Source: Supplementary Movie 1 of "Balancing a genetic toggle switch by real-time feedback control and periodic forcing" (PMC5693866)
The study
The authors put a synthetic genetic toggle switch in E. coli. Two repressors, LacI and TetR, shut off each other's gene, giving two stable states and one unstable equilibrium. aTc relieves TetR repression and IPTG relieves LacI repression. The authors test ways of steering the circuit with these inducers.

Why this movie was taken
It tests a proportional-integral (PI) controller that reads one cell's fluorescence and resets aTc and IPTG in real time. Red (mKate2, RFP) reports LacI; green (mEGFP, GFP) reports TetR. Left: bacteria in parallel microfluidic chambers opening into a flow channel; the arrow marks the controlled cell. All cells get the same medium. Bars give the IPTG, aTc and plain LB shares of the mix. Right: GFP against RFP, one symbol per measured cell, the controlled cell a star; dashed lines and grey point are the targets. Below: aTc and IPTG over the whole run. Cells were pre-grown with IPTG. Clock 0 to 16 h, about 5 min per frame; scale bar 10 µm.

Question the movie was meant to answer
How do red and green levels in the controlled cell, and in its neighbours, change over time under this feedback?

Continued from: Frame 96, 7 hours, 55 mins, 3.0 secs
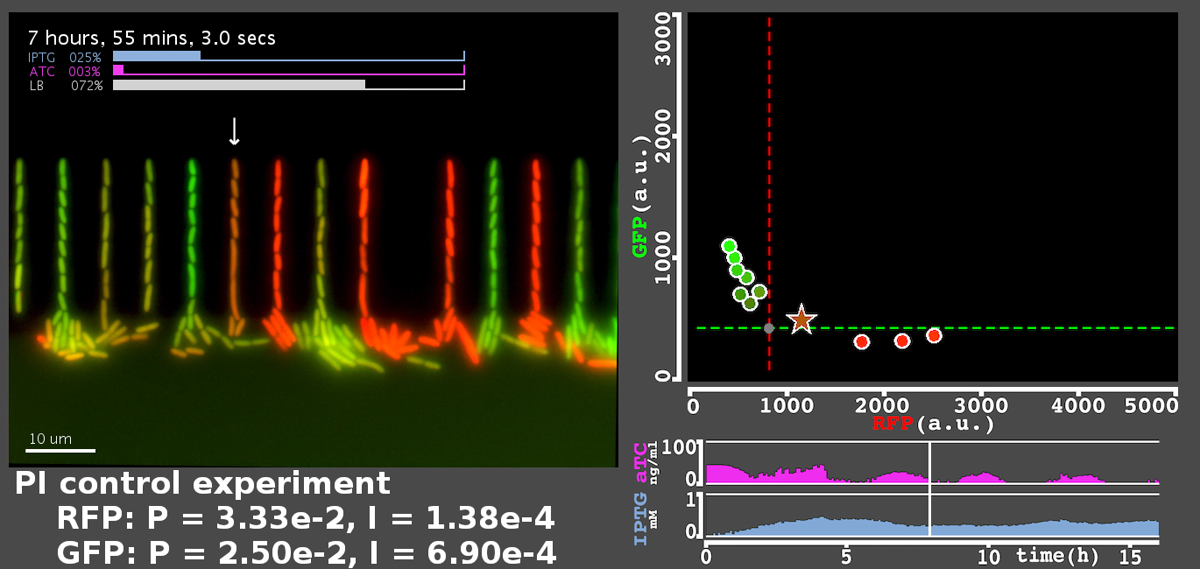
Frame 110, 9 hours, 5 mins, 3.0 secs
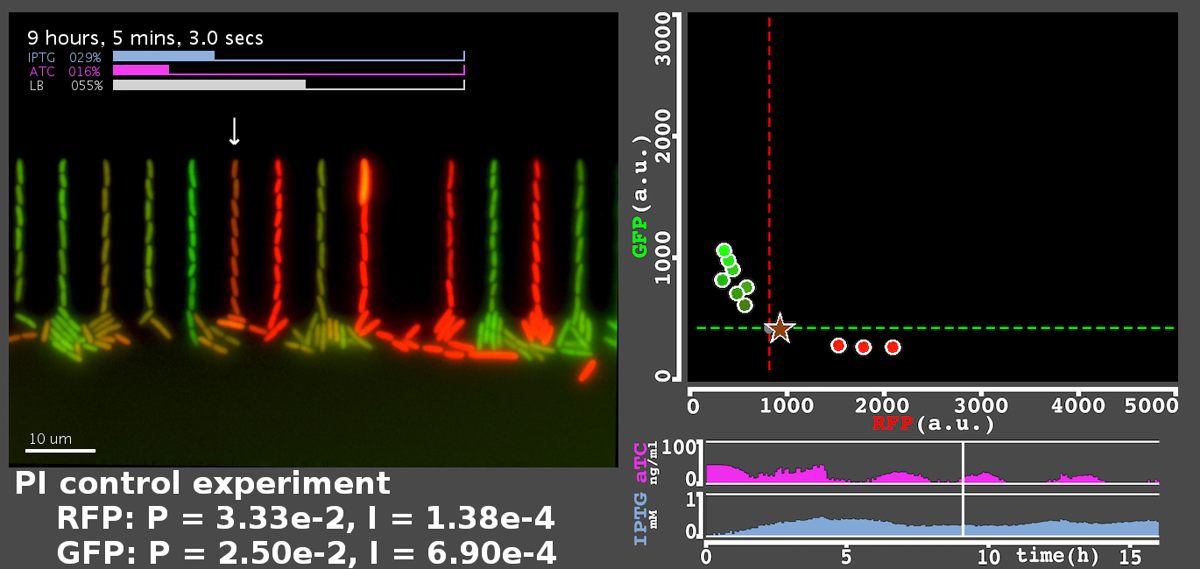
The controlled cell's LacI overshoot peaks and reverses as TetR, freed from aTc, regains its hold on the LacI gene. mKate2 rises from about 1,150 to 1,340 by 8:20, outlasting the aTc cut, then falls to 930; mEGFP drifts from 480 to target, about 420, and stays there. Steady mEGFP means TetR synthesis roughly matches dilution, while LacI is still made, but too slowly. Both repressors are now near target, though mKate2 is still moving. aTc returns mainly after 8:40, reaching 16%, probably too late to explain these levels.

All measured neighbours also gain, then lose, mKate2. mEGFP slips to 270–280 in the LacI-dominated lineages and barely changes in TetR-richer ones, so the medium shifts both groups without merging them.

In another LacI-dominated chamber, the innermost cell grows brighter in both reporters and looks unusually long, while its chamber-mates do not. It has probably slowed growth or division, letting stable proteins accumulate undiluted.

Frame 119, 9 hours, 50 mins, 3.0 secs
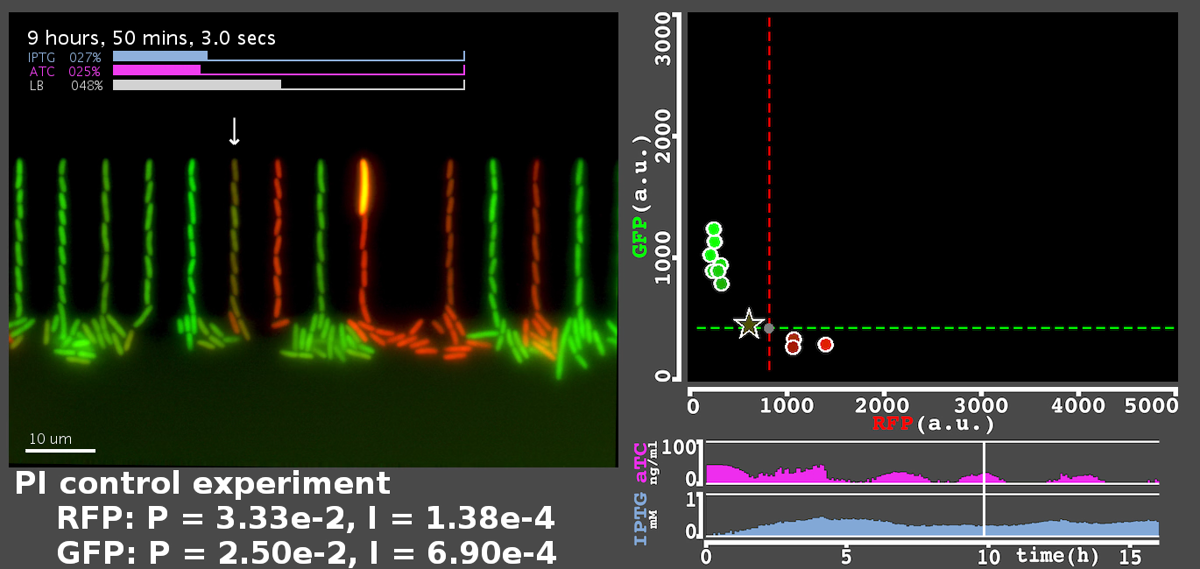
The controlled cell sheds LacI past its target, then stops as returning aTc lets LacI synthesis catch up with growth dilution. Its mKate2 falls from about 930 to 610 by 9:35, then holds, while mEGFP stays near target, drifting from about 420 to 455. aTc has mostly climbed, to 25%, since its main return after 8:40, so the 50–60 min delay resembles earlier responses. Stopping one repressor's fall before its rival rises far makes this swing toward TetR milder than the last, so feedback may be damping the oscillation.

TetR-richer neighbours keep losing mKate2, to 210–350, and gaining mEGFP, to 760–1,240. LacI-dominated lineages lose about a third of their mKate2, then level off like the controlled cell, so medium and inherited state both matter.

The unusually long innermost cell elongates by roughly a quarter without dividing, far slower than the 37-min doubling of ordinary cells, and brightens, especially in mEGFP, while its chamber-mates lose mKate2. This supports impaired growth and division, leaving accumulated protein poorly diluted.

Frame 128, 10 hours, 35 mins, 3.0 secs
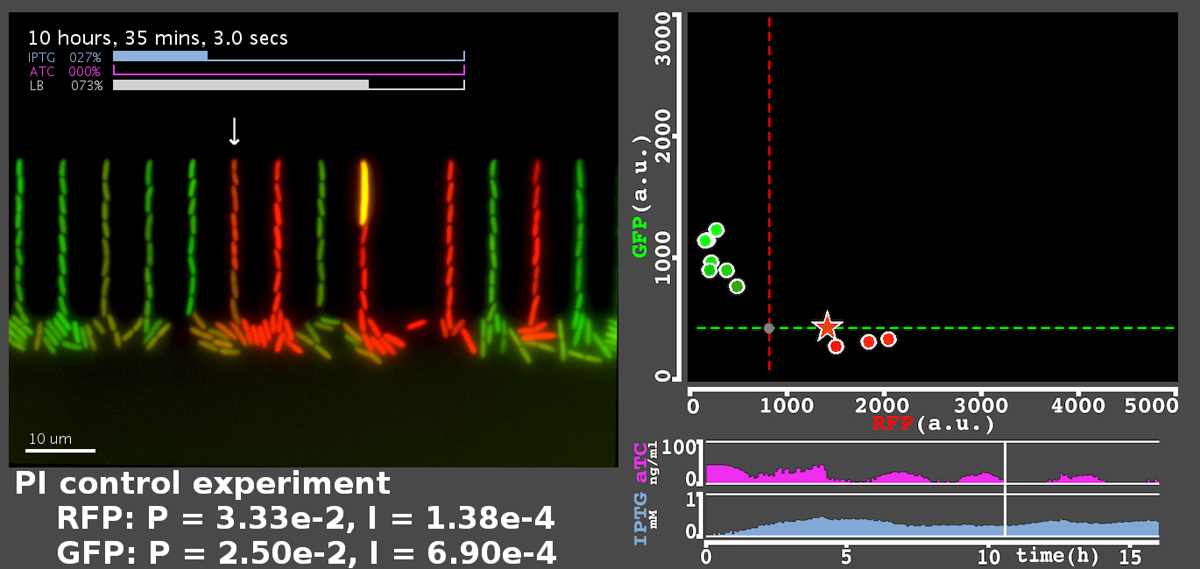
The controlled cell swings hard back toward LacI, so the last mild turn was not the start of damping. Its mKate2 holds near 600 until about 10:00, then more than doubles to 1,420, crossing target near 10:15 and exceeding the previous peak of about 1,340. The rise quickens even as aTc falls from 25% to zero. With cells doubling about every 37 min, LacI synthesis must have increased at least threefold, probably because aTc already inside the cells still disables TetR and mKate2 is still maturing. mEGFP stays near target, about 430, so TetR production still roughly matches dilution.

The LacI-dominated lineages rise with it, to 1,500–2,040 mKate2. TetR-richer cells diverge: the one with least mEGFP reaches about 490 mKate2, while some with more mEGFP slip toward 150, presumably because their larger TetR pool outlasts the same aTc pulse.

The elongated cell lengthens only about 15%, still undivided, and gains mEGFP while its LacI-dominated chamber-mates gain mKate2.

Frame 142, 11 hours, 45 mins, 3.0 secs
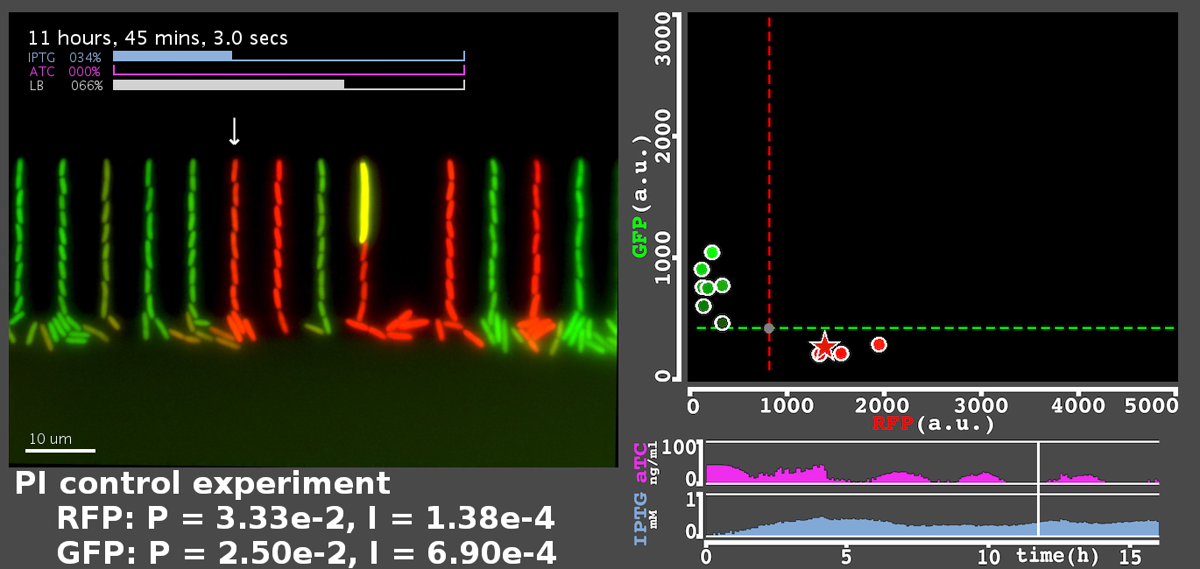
The controlled cell overshoots into the LacI-dominated state, its farthest excursion from target since the run's start. With aTc at zero throughout, mKate2 still rises from about 1,420 to 2,060 by 11:10, then reads down to 1,390, while mEGFP drops from 430 to 275. Abundant LacI now probably holds TetR production below dilution, and the cell overlaps its LacI-dominated neighbours. IPTG rises from 26% to 34%, which should weaken LacI, but mEGFP has not recovered.

mKate2 peaks together in those neighbours, then falls 25–30%, consistent with delayed aTc clearance restoring TetR activity. Most TetR-richer cells also read 15–25% lower in mEGFP after 11:20, but in the images they do not dim, so readings are probably starting to run low and part of the mKate2 fall is overstated. The controlled cell's loss of mEGFP is real, as it also fades in the images.

The elongated cell lengthens by about 30% in 70 min, still undivided, and shifts further toward mEGFP beside LacI-dominated chamber-mates. At that pace it would take about 3 h to double, against 37 min for ordinary cells, so elongation is strongly slowed as well as division blocked.

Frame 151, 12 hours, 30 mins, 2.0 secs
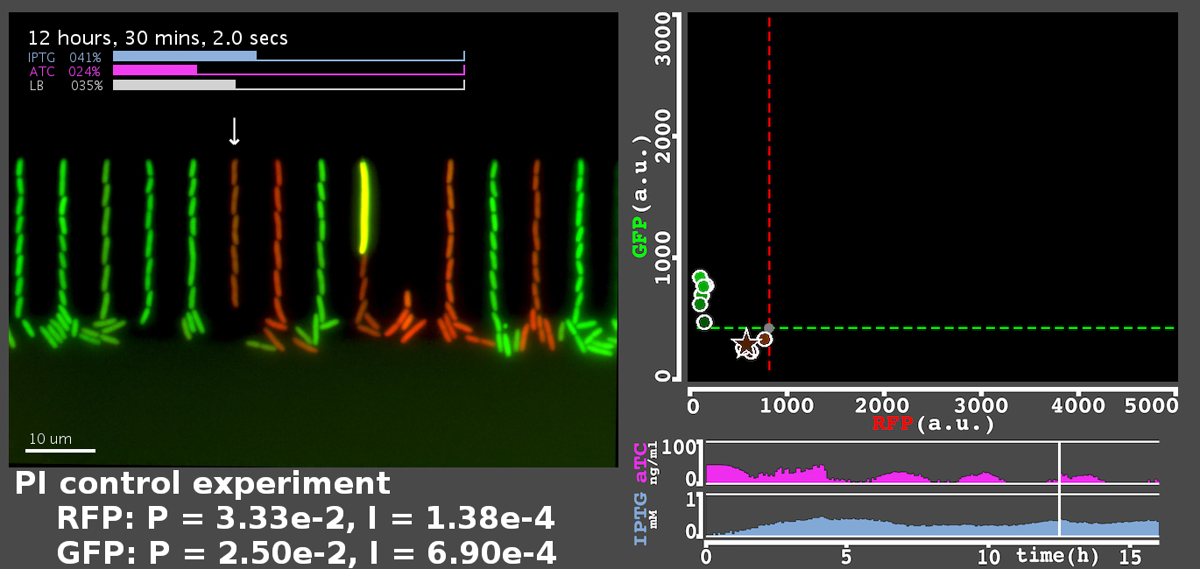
The controlled cell drops out of LacI dominance because TetR, freed while aTc was at zero, now holds LacI synthesis below growth dilution. Its mKate2 reads from about 1,390 down to 590, crossing target near 12:10, but TetR-rich neighbours with almost no LacI to lose also read sharply lower in mEGFP until about 12:15, although in the images they do not dim. Readings therefore run low here. By its brightness in the images, the controlled cell's mKate2 falls by roughly 45%, halving in about 50 min and nearing target only around 12:30. That is slower than the 35-min doubling of the cells, so some LacI is still being made. mEGFP bottoms near 12:00–12:10, then starts to recover, to a reading of 290, probably as fading LacI, further weakened by IPTG rising to 41%, releases TetR production.

The LacI-dominated neighbours fade with it. TetR-rich cells hold their state, with mEGFP brightness nearly constant.

aTc stays at or below 10% until 12:25 and reaches 24% only now, as mKate2 is still falling. The elongated cell gains just over 10% in length, still undivided.

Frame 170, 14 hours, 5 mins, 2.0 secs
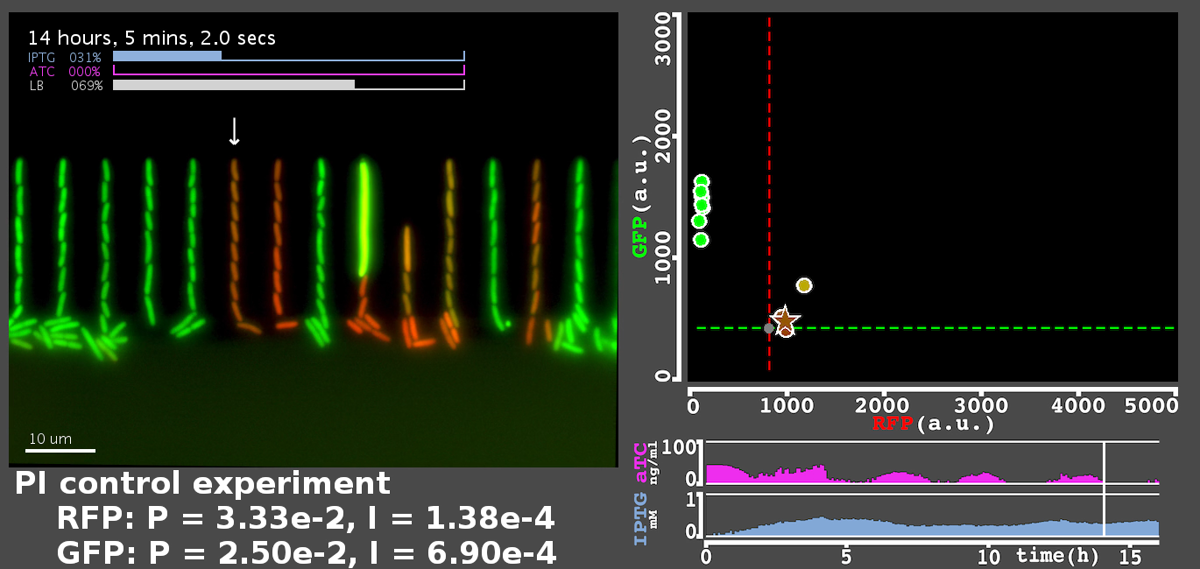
The controlled cell first regains TetR, then swings back toward LacI, because the latest aTc pulse takes effect late. Its mEGFP reads from about 290 up to 530 by 13:20 as low LacI and IPTG at 33–41% release TetR production; the images show a smaller gain of nearly half, because readings were still recovering. mKate2 keeps fading in the images until about 13:20, with readings near 500, and then rises mainly after 13:35, from 530 to 980, crossing its target just before 14:00. With growth near a 37-min doubling, LacI synthesis must have at least tripled. The controller has already cut aTc from about 20% to zero, but drug inside the cells and maturing mKate2 could again drive overshoot.

LacI-richer neighbours also gain mEGFP by about half, as expected when their LacI fades. TetR-rich cells read nearly twice as high by 13:20, yet hardly brighten in the images, so this is mostly the readings recovering and their state has not changed. LacI-richer neighbours then gain mKate2 with the controlled cell, whereas TetR-rich cells stay near 1,150–1,620 mEGFP and locked.

The elongated cell lengthens by about a quarter, still undivided. Next door, cells growing from the mouth are refilling a partly empty chamber.

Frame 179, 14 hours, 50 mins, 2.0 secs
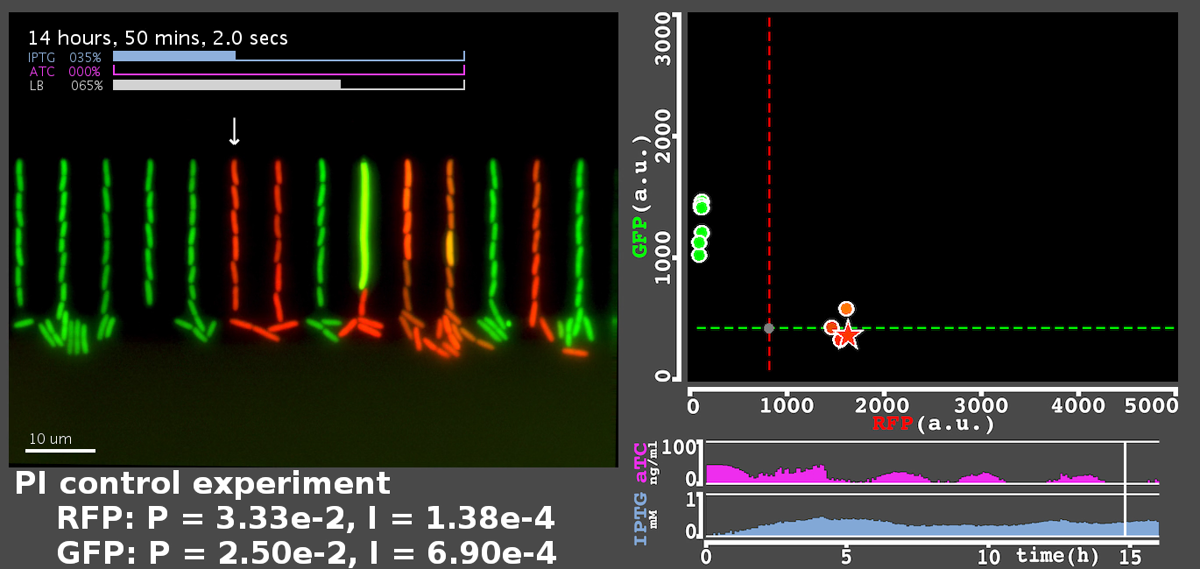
The controlled cell overshoots into LacI dominance again and then levels off, as growth dilution catches up with LacI synthesis. With aTc at zero throughout, mKate2 climbs from about 980 to 1,500 by 14:30, then only to 1,630. With cells doubling about every 37 min, synthesis need have dropped only by a third or slightly more from its peak to give this plateau, so TetR has probably just begun to regain its hold. mEGFP falls through target, from 490 to 370, and dims similarly in the images, as abundant LacI holds TetR production below dilution; IPTG rising to 35% has not reversed this.

LacI-richer neighbours follow to about 1,450–1,650 mKate2, leaving two widely separated groups. TetR-rich cells stay locked near 120 mKate2; their mEGFP reads roughly 10% or more lower but dims by only a few per cent in the images, so their state is essentially unchanged.

The partly empty chamber has refilled, giving it a new innermost cell. The elongated cell lengthens about 10%, still undivided.

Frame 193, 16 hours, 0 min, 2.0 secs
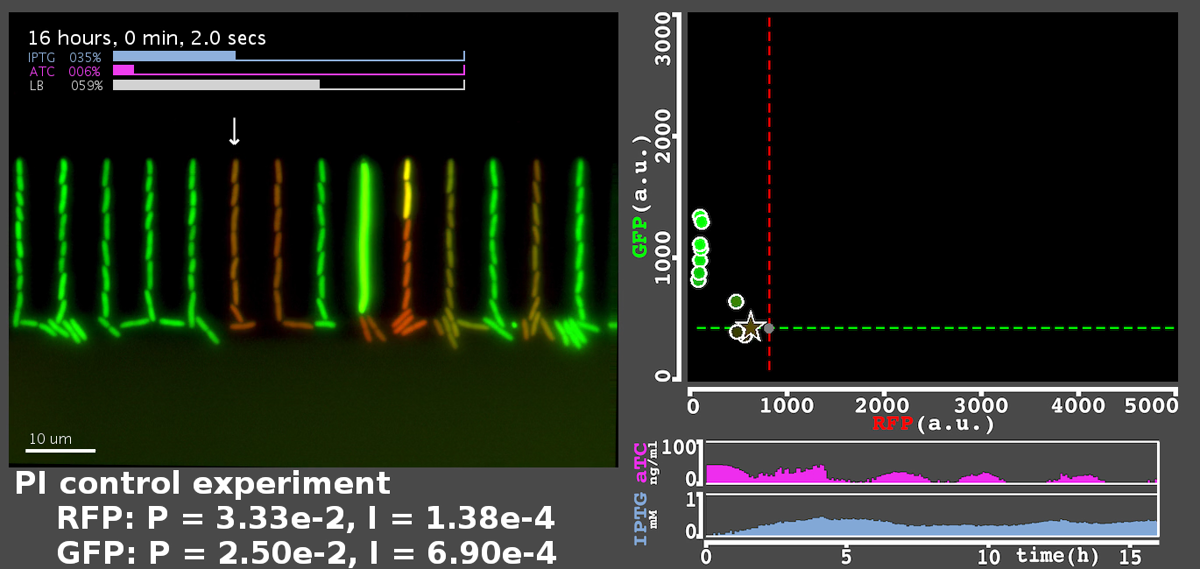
The controlled cell leaves LacI dominance again, as TetR freed from aTc cuts LacI synthesis below growth dilution. Its mKate2 reads down slowly until 15:00, then from about 1,560 to 630, crossing target near 15:45. Halving takes about 45 min by the readings and longer in the images, against a 36-min doubling of the cells, so some LacI is still made. mEGFP recovers from about 340 to 430, mostly after 15:35, as LacI's hold weakens. aTc returns only after 15:30 and stays within 10%. The run ends near both targets, but in mid-swing: feedback has kept the cell cycling around the target, not resting there.

LacI-richer neighbours follow, losing about two thirds of their mKate2 by reading and nearly half in the images. TetR-rich cells stay locked near 100; their mEGFP reads 10–20% lower but dims only about 5% in the images.

The elongated cell lengthens nearly 20%, undivided. In the next chamber, the innermost tract brightens, especially in mEGFP, and lengthens, perhaps through similarly impaired growth. One chamber beyond, growing chamber-mates push a bright cell out, so only closed-end lineages persist.

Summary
In these E. coli, LacI and TetR repress each other's genes. aTc disables TetR and IPTG disables LacI, while growth dilutes existing protein, so control acts by changing synthesis. Septum spacing shows that ordinary cells double about every 37 min throughout, so the dilution rate barely changes. All cells began TetR-high. Under aTc, LacI rose after about 40 min, and by 1:55 the cells were mixed. From about 2:00 to 4:25 the plotted readings ran low in every cell and both channels: they dip and recover, but the cells in the images do not. In the images the controlled cell passed its mKate2 target in this period and stayed above it until about 5:30, while the controller kept adding aTc. Readings ran moderately low again around 11:45–13:00.

The controlled cell then cycled around its target. mKate2 read a plateau near 1,370 (4:50–5:30) and peaks near 1,340 (8:20), 2,060 (11:10) and 1,630 (14:45), roughly every 3–3.5 h, with troughs near 500–600. Turning points trailed aTc changes by about 30–60 min, probably reflecting drug entry and clearance, protein synthesis, dilution and mKate2 maturation. This delay can explain repeated overshoot. Neighbours in identical medium separated into TetR-rich lineages and LacI-richer ones, each mostly shared along a chamber.

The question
The controlled cell went from TetR-high (0:00) through a mixed, LacI-rich state (by image brightness, 2:25–5:30), then oscillated between mild TetR dominance (about 7:00) and LacI dominance (about 11:10), ending near target but still moving (16:00). After 4:30, where readings and images mostly agree, mKate2 ranged from about 480 to 2,060 and mEGFP from 240 to 660, without settling into either state. LacI-richer neighbours largely followed its later swings, whereas most others became locked TetR-rich, near 100 mKate2 by the end. The movie answers how levels changed, except where the readings ran low. It only partly shows that feedback was responsible: one controlled cell cannot separate control from inherited state. The same paper's Supplementary Movies 3 and 4 help. When their periodic stimulation ended and inducers were held constant, the measured cells became LacI-rich in Movie 3, and split between LacI-rich and TetR-rich in Movie 4, within several hours. Steady inducer therefore did not keep cells between the states there, although dose and history differ.

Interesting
First, one innermost cell last divided at about 7:25, was clearly overlong by 9:05 and reached about 20 µm, nearly filling its chamber. It took hours to double in length, so growth was slowed as well as division blocked, and it shifted toward mEGFP while chamber-mates stayed LacI-richer. An overlong innermost cell in Supplementary Movie 2 shifts the same way, which suggests that this recurs. Its cause, and whether slow growth itself favours TetR, are uncertain. Labelling FtsZ, DNA and the SOS response, or inducing filamentation, would test this.

Second, the joint dips and rises in both readings (3:45 and 4:50, 12:15 and 13:20) tempt one to infer changing growth or expression capacity. Growth rate, sharpness and background stay steady, and cells keep their brightness through the first dip, as TetR-rich cells do through the second, so a reading error is more likely, with fairly high confidence. Its source is unknown. Because the aTc supplied follows those readings, the error probably prolonged the first overshoot. Raw images with independent segmentation and a constitutive third reporter would settle it.

Third, during the first switch, cells nearer the open ends changed before innermost cells in most chambers, a difference largely gone by about 1:30. They may meet inducer sooner or carry younger poles; in other work, E. coli daughters that inherit the old pole elongate more slowly and contain fewer expressed gene products [PMC11578582]. The pattern is clear, its cause is not. A tracer dye, growth rates by position and pole-age tracking could separate these explanations.

